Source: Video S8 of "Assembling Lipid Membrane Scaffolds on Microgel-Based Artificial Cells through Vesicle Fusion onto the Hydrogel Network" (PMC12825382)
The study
The authors make alginate hydrogel beads, roughly 100 µm across, in a microfluidic device as cell-free "artificial cells". They incubate them with small lipid vesicles (DOTAP:DOPE, about 120 nm) to apply a lipid coating, then test the properties of the coated beads. No living cells are filmed here.

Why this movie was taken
It belongs to the permeability tests. Bare alginate hydrogel is porous to small molecules. The bead here is of the "fully coated" type, incubated with vesicles for 24 h, then resuspended in fresh lipid-free buffer containing 0.25 mM calcein, a small (about 622 Da) dye that does not cross lipid membranes. Green is calcein fluorescence. The coating carries a rhodamine lipid label according to the methods, but only a green signal is seen in the frames supplied. Confocal microscopy, single panel. Printed clock 0 to 30 min; 7 frames, so probably about 5 min apart (interval not stated). Scale bar 20 µm.

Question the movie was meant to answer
How is calcein distributed between the surrounding solution and the coated bead over 30 min, and does this change?

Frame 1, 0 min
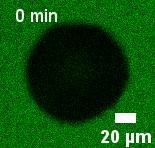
The system is a cell-free compartment: a calcium-crosslinked alginate bead whose water-filled mesh is far wider than a calcein molecule, loaded with lipid from DOTAP:DOPE vesicles. Cationic DOTAP probably holds the lipid to the negatively charged alginate. The coating is probably not just a thin shell: in companion movies of this study, labelled lipid moves inward from the surface and by 8 h fills all but a dim core roughly 10–20 µm in radius, or nearly the whole bead. A 24 h bead probably carries lipid through most of its gel. Continuous bilayers would stop the charged, water-soluble dye, whereas connected water gaps would let it through.

At the printed zero, calcein fills the surrounding solution evenly and is strongly excluded from the bead, about 97 µm across, with no inward plume marking a leak in this optical section. The interior is not fully dark, however: as displayed, it shows about a tenth of the outside level near the margin and about a fifth at the centre. The central excess could be trace dye in the part of the gel that lipid reaches last, or stray or scattered light. Free diffusion should fill an uncoated gel this size within seconds to tens of seconds, so the lipid is probably already acting as a barrier, although the delay since dye addition is not stated. Repulsion between anionic alginate and anionic calcein could contribute, and only an uncoated bead would separate the two.

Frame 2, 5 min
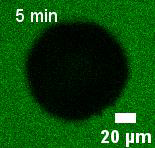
The coated bead keeps calcein out for another five minutes, and the weak signal inside it falls by about 40% at the centre and by a similar fraction in the outer gel. The solution loses only about 1%, and no gradient spreads inward from the margin. Stray light from the surrounding dye should have stayed with that dye, so it does not easily explain the drop. The bead more likely held a little fluorescent material, perhaps trapped calcein, that was bleached or quenched without being replaced. A small shift in the detector's dark level could account for part of the bead-wide fall but not for the extra loss at the centre. The whole bead has moved by about 2 µm without changing size.

The wait is informative because calcein should cross a bare gel this size in seconds. By rough estimate, a micrometre-wide hole in a thin shell around open gel would have brightened the whole interior noticeably by now. If lipid extends deep into the gel, though, a surface gap would open only onto the next lipid layer, so one dark section cannot show that the outer surface is free of holes. Persistence alone also does not rule out charge repulsion by alginate, although buffer salt usually weakens it.

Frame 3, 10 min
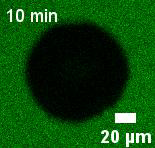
The coated bead is still holding calcein out at 10 min, while its weak internal signal keeps fading. The centre drops by about a fifth and the gel around it by about a third, against about 2% for the solution. Nothing advances from the margin, so the change is loss of signal already inside and not entry of dye. Dye lost this way is not being restored from the bright solution next to it, which itself points to slow exchange across the bead surface if the internal signal is calcein.

The longer wait tightens the limit on leaks only with assumptions. In a thin shell around open gel, a single hole 1 µm wide would by now have let the interior reach perhaps a third to a half of the outside level, if entering dye stayed fluorescent. If less than about 5% had entered and none was lost, average permeability would be below roughly 1.4 × 10⁻⁷ cm/s. Whatever is dimming the interior could also hide a slow leak. An intact bilayer is expected to be tighter still for calcein, so this assay mainly tests for connected gaps. The bead also keeps its size, giving no sign of swelling or shrinkage that might strain the coating.

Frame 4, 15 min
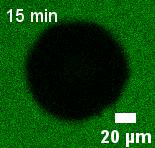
Calcein still stays outside the bead at 15 min at nearly steady brightness, with no inward gradient. The internal signal dims again, by about a fifth at the centre and more slowly in the outer gel. The half-way point of the dye boundary keeps the same radius, so the small shift of the bead is drift and not dye entry or shrinkage.

This bears on how the lipid is probably arranged. Loosely packed, unfused vesicles should be a poor barrier, because calcein is only about a nanometre across and could pass through connected gaps between them. In companion movies from this study, a bleached patch of labelled lipid partly refills over about five minutes, in a thin coat and also in a coat that has grown tens of micrometres deep at its thickest. Lipid therefore exchanges along at least those coats, as expected if vesicles have merged, although one other coat filmed hardly recovered. Continuity in this bead is an inference. Dye exclusion could come from one sealed surface membrane, from many stacked or interconnected bilayers within the gel, or from both. Calcein also forms no bright rim, so there is no sign of anionic dye building up on cationic DOTAP, though quenching could hide some.

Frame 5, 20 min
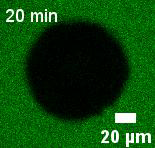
Calcein stays outside the bead between 15 and 20 min at an unchanged level, while the signal at the bead's centre falls by a further quarter or so. This interval separates the two clearly: the solution does not dim at all, so the central loss is not a general fading of the dye or the light source. The margin neither moves inward nor shows a local leak.

A fading interior is an imperfect record of leaks. Dye admitted by a brief opening would normally spread through open gel and be trapped once the lipid resealed, but if internal dye is being bleached or quenched, a small early leak could be erased. By rough estimate, if less than about 5% had entered in 20 min and none was lost, average permeability would be below roughly 7 × 10⁻⁸ cm/s. If dye inside were lost over about 10 min, as the central signal is, the limit would relax to roughly 1–2 × 10⁻⁷ cm/s.

Hole-size limits weaken further if lipid fills the gel, as companion beads suggest. A surface defect would then lead into a lipid-packed path, and little water would be left for dye to occupy. The darkness may thus reflect a bead with a lipid-filled interior as much as a sealed surface, and this dye-only view cannot show the lipid's depth.

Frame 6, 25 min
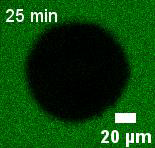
The coated bead still excludes calcein at 25 min, and the central haze has almost merged with the darkness of the surrounding gel. The solution dims by about 2%, and the bead shifts by about a micrometre with no dye front moving inward.

The darkness could in principle hide dye that entered but stopped fluorescing. Calcium, the crosslinker, is expected to quench calcein little near neutral pH, and self-quenching needs concentrations far above 0.25 mM. Bleaching of a small trapped pool is harder to dismiss, because the interior has lost signal much faster than the solution, where fresh dye can diffuse in. A bead open to exchange would be refilled in the same way, so the dark gel still probably means that little dye enters.

The lipid mixture offers a plausible reason for the barrier. In other systems, DOTAP mixed with phosphoethanolamine lipids makes vesicles more fusion-prone than phosphatidylcholine does (PMC6669649), and DOPE's small headgroup favours the bent membranes formed during fusion. In this study's description, DOTAP:DOPE lipid penetrates the gel, whereas a DOTAP:DOPC coating does not. Fusion and penetration probably went together during the 24 h coating step, but this movie begins after that and cannot show either.

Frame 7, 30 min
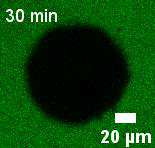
The coated bead still excludes calcein at the end of the 30 min test, and its interior has now levelled off: centre and outer gel are equally dark, at about 4% of the outside level as displayed. The centre began near a fifth of that level, whereas the solution has lost only about 6% in all. The bead has drifted by about 2 µm since 25 min, without shrinking or letting a dye front in.

By rough estimate, if less than about 5% entered and none was lost, average permeability is below roughly 4–5 × 10⁻⁸ cm/s. If internal dye was being destroyed as fast as the central signal faded, a limit of 1–2 × 10⁻⁷ cm/s is safer. Both assume a gel whose water dye could fill. The simplest explanation is that lipid blocks calcein's path, either as a sealed surface membrane or as membranes packed through an otherwise porous gel. Without an uncoated bead here, a contribution from alginate's charge remains possible.

For an artificial cell, such a barrier should also slow the escape of similar charged solutes, though outward leakage was not tested. If lipid fills the gel, it would also leave less free water for reactions inside. Small uncharged molecules can cross bilayers much faster, so the result does not extend to them. Charged nutrients would probably need added pores or transporters to enter.

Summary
The system is a cell-free alginate bead, about 97 µm across, whose water-filled mesh should admit calcein within seconds to tens of seconds if bare. Lipid from DOTAP:DOPE vesicles coats it and, judging from companion movies in which labelled lipid nearly fills the gel by 8 h, probably extends through most of this 24 h bead. Cationic DOTAP probably anchors lipid to the anionic gel, and the membranes' oily core should stop the charged dye.

At 0 min calcein already fills the solution evenly but is strongly excluded from the bead, whose interior shows about a tenth of the outside level as displayed, rising to a fifth at the centre. Over 30 min that weak internal signal fades to about 4% throughout, fastest in the first 5 min and level by the end, while the solution loses only about 6%. No dye front advances inward, no local plume marks a leak, and the bead keeps its size while drifting by a few micrometres.

If less than about 5% of the outside concentration entered, average permeability is below roughly 4–5 × 10⁻⁸ cm/s, or 1–2 × 10⁻⁷ cm/s if dye inside was also being lost. These figures assume gel water that dye could fill. Companion bleaching movies show lipid exchanging along thin and thick coats, which supports merged membranes, but the lipid of this bead is not visible.

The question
Calcein remains in the surrounding solution and is strongly excluded from the coated bead throughout the 30 min, with no detectable net entry. What changes is small and in the opposite direction: the bead interior becomes darker. The 0 min frame shows the starting exclusion and the weak internal signal, the 5–25 min frames show that signal fading, and the 30 min frame shows a uniformly dark interior beside bright solution.

It only partly answers why. Without an uncoated bead or visible lipid here, a sealed surface membrane, lipid filling the gel and charge repulsion by alginate cannot be separated. Entry too small for this display to reveal, slow entry hidden by fading, and variation between beads also remain untested.

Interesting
First, the bead's internal signal fades about fivefold at the centre while the solution barely dims. Stray light from the solution should not do this. Trace dye trapped in the gel, then bleached without replacement, is plausible, and the central haze is about the size of the core that lipid reaches last in companion beads. Signal from lipid or gel, or a drifting dark level, could contribute. Confidence is moderate that the fade is real and low for its cause. Imaging dye-free coated beads and using raw intensities, with bleaching controls, would separate these.

Second, calcein forms no bright rim despite the coating's cationic DOTAP. Alginate or buffer ions may neutralise or screen that charge, or bound dye may be quenched. The absent rim is clear at this resolution, but its cause is uncertain. Zeta-potential measurements, salt variation and calcein lifetime imaging could test it.

Third, the dye boundary is about 7–8 µm wide, yet its mid-point stays at the same radius to within about 0.3 µm. This is probably optical blur from a curved bead, although a dye-accessible outer zone is possible, with low confidence. Higher-resolution rhodamine–calcein stacks would show whether dye stops at the surface or within a lipid-filled gel, and comparing 1 h with 24 h beads would separate a sealed membrane from a filled interior.

